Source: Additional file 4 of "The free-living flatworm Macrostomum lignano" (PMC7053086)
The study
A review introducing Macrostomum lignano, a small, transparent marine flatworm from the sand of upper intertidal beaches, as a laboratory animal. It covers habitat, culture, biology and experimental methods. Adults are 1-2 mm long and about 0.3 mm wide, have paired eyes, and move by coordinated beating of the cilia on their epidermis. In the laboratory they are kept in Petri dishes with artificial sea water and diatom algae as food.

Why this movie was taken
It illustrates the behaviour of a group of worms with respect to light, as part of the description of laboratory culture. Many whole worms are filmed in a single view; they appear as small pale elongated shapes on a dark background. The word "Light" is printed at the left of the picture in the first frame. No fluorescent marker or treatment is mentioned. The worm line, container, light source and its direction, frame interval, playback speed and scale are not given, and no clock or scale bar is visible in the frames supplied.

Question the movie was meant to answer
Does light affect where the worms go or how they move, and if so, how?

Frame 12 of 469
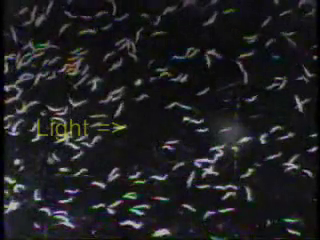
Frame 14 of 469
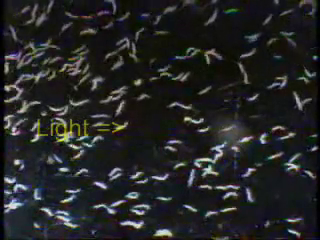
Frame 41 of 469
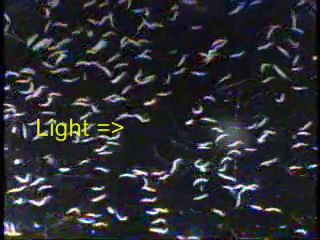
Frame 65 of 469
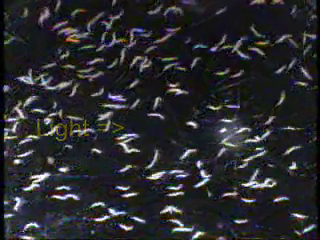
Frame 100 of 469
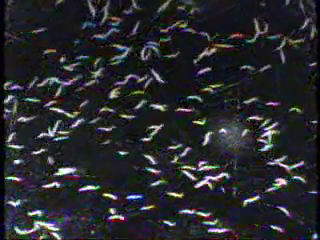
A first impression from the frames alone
Body axes tilt in different halves under the two lights, as if worms read the local ray direction. Seen: under the first light the lower worms lie almost along the arrow while many upper label-side worms lie obliquely, tilted the same way as each other. Under the second light many lower worms (clear around 282-308) take a similar oblique tilt, while upper worms lie closer to the axis. In both cases the tilted half seems to be the dimmer half. Inference: if the two lamps sit low on one side and high on the other, this is the pattern expected when each worm steers away along the local ray rather than along a group-wide axis. That would recast the 'uneven compliance' of the upper worms as accurate orientation to a diverging beam, and would be stronger evidence for true phototaxis than the mean reversal.

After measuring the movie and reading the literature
Fleeing flatworms fan out from the lamp
When a crowd of small marine flatworms flees a lamp, their paths fan out slightly across the picture and the fan turns over, more weakly, when the light changes side; this is what worms heading away from the lamp as seen from where each one is would do, but one movie with unmeasured lamps cannot prove it.

Macrostomum lignano flees light, and this movie was made to show it. The first reader noticed something finer: worms in one half lie oblique under one lamp, and worms in the other half under the other. The tests that would settle why (a collimated beam, measured lamps) cannot be run here, so I tested the pattern and what the movie can say about its cause.

The pattern is there in 3 of 3 light periods. With the light on the left, body axes tilt 24 deg in the top quarter and 4 deg at the bottom; with it on the right, about 0 and 15; when the left light returns, 17 and 1. Tracked headings, which do not depend on body shape, change by +14, -5 and +15 deg per 100 pixels upwards. The two left-light fans are strong. The right-light reversal is weak: all four columns have the right sign, none is significant alone, and it appears mainly in the later half. Alignment collapses at each switch and rebuilds over tens of frames, so this is behaviour, and rotated test images were read correctly.

A lamp low on the left and one high and farther away on the right would produce this. The two left-light periods, fitted separately, put the lamp at nearly the same spot, and the picture is brightest at lower left. Sorting and crowding are too small for the left-light fans.

One rival survives in part. Worms spreading outwards on a tilted axis would also reverse the angle gradient, and that model predicts almost as well. If the spreading were constant it would be equal under both lamps, and it is not: the difference is 0.095 [0.038, 0.156]. But the right-light fan grows with time, which a stationary lamp does not predict either, and away from the edges only 2 of 6 windows are clear. I put local bearing at 0.55 and spreading at 0.25.

The larger claim goes too far. Around a point lamp, rays and the intensity gradient point the same way, so the fan is not evidence for one over the other. Nor is the tilted half clearly dimmer under the right light.

The paper reports negative phototaxis only. The nearest work, on the planarian Dugesia, found flight split into two clusters; here one cluster fits better in 3 of 3 periods. This is a modest new case of a known behaviour. With a collimated beam the fan should vanish if worms follow the light's direction, and stay if they merely spread.

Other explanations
1. Outward spreading (to walls or from the crowd) unrelated to lamp geometry, on a common tilted axis. Predicts the same reversal in angle. For: fits almost as well, cross-validated 0.8211-0.8213 against 0.8219; edges carry much of the slope; the right-light change with time. Against: a constant drift is rejected by the left-right difference 0.095 [0.038, 0.156]; pooled over the two switches, when heading is scrambled, drift is 0.042 [-0.077, 0.159], too loose to decide. A drift that varies with time is not excluded. About 0.25.
2. Slow or poorer turning in the dim half. For: in the third period top-half tilt falls from 38 to 9-10 deg and heading concentration is lowest in the top row (0.61). Against: first-light tilt lasts over 100 frames, and the lower tilt under the right light does not decay. About 0.1, or a contributor.
3. Local crowding. A crowd term added to parallel headings gains almost nothing: 0.8154 against 0.8150. About 0.03.
4. Sorting (worms that happen to head up end up high). Residual vertical speed decorrelates within about 12-24 frames; at that persistence simulation gives at most about 0.04 against 0.16, 0.055 and 0.137 observed. It could explain the weak right-light value but not the left-light ones. About 0.04.
5. Artefact (camera tilt, lens distortion, smear, orientation-dependent visibility). A fixed distortion cannot reverse with the lamp; axis and heading agree; rotation control passes. About 0.03.

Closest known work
NEAREST: PMC6155068 (passages opened), the planarian Dugesia japonica in a one-lamp orientation assay. Same: a flatworm with paired eyes perceives light-source direction and flees. Differs: its trajectories form two clusters about 50 deg apart, linked to a rear blind field; here one cluster is preferred over two. Left as new: a position-dependent heading fan in a crowd of Macrostomum lignano, modest and not fully attributed.
PMC4758948 (passages opened): Synechocystis senses the position of a source and ignores a projected gradient; a bacterium, with the separating experiment missing here.
PMC6062584 (passages opened): Drosophila larvae use intensity and directionality, separated by a tilted pattern.
PMC7619487 (passages opened): negatively phototactic Chlamydomonas swim directly away from a collimated beam.
PMC4059887 (passages opened): Platynereis larvae steer by left-right light comparison; a possible mechanism.
PMC4657317 (passages opened): planarian negative phototaxis.
PMC4262426, PMC5536891 (not opened, abstracts only): planarian light avoidance by wavelength.
Two Macrostomum searches returned no paper measuring its heading relative to light.

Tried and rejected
Converging beam: wrong sign in 3 of 3 periods. Fixed camera or lens distortion: cannot reverse with the lamp. Axis-measurement bias: rotation control passed, headings agree. Constant outward drift: rejected by the left-right difference, though a time-varying drift is not. Crowding: negligible. Sorting: too small for the left-light periods. Two heading clusters: one preferred in 3 of 3 periods. Distance dependence of angle: not resolved. Script errors: a check failed; checks stopped part-way and were completed by checks.

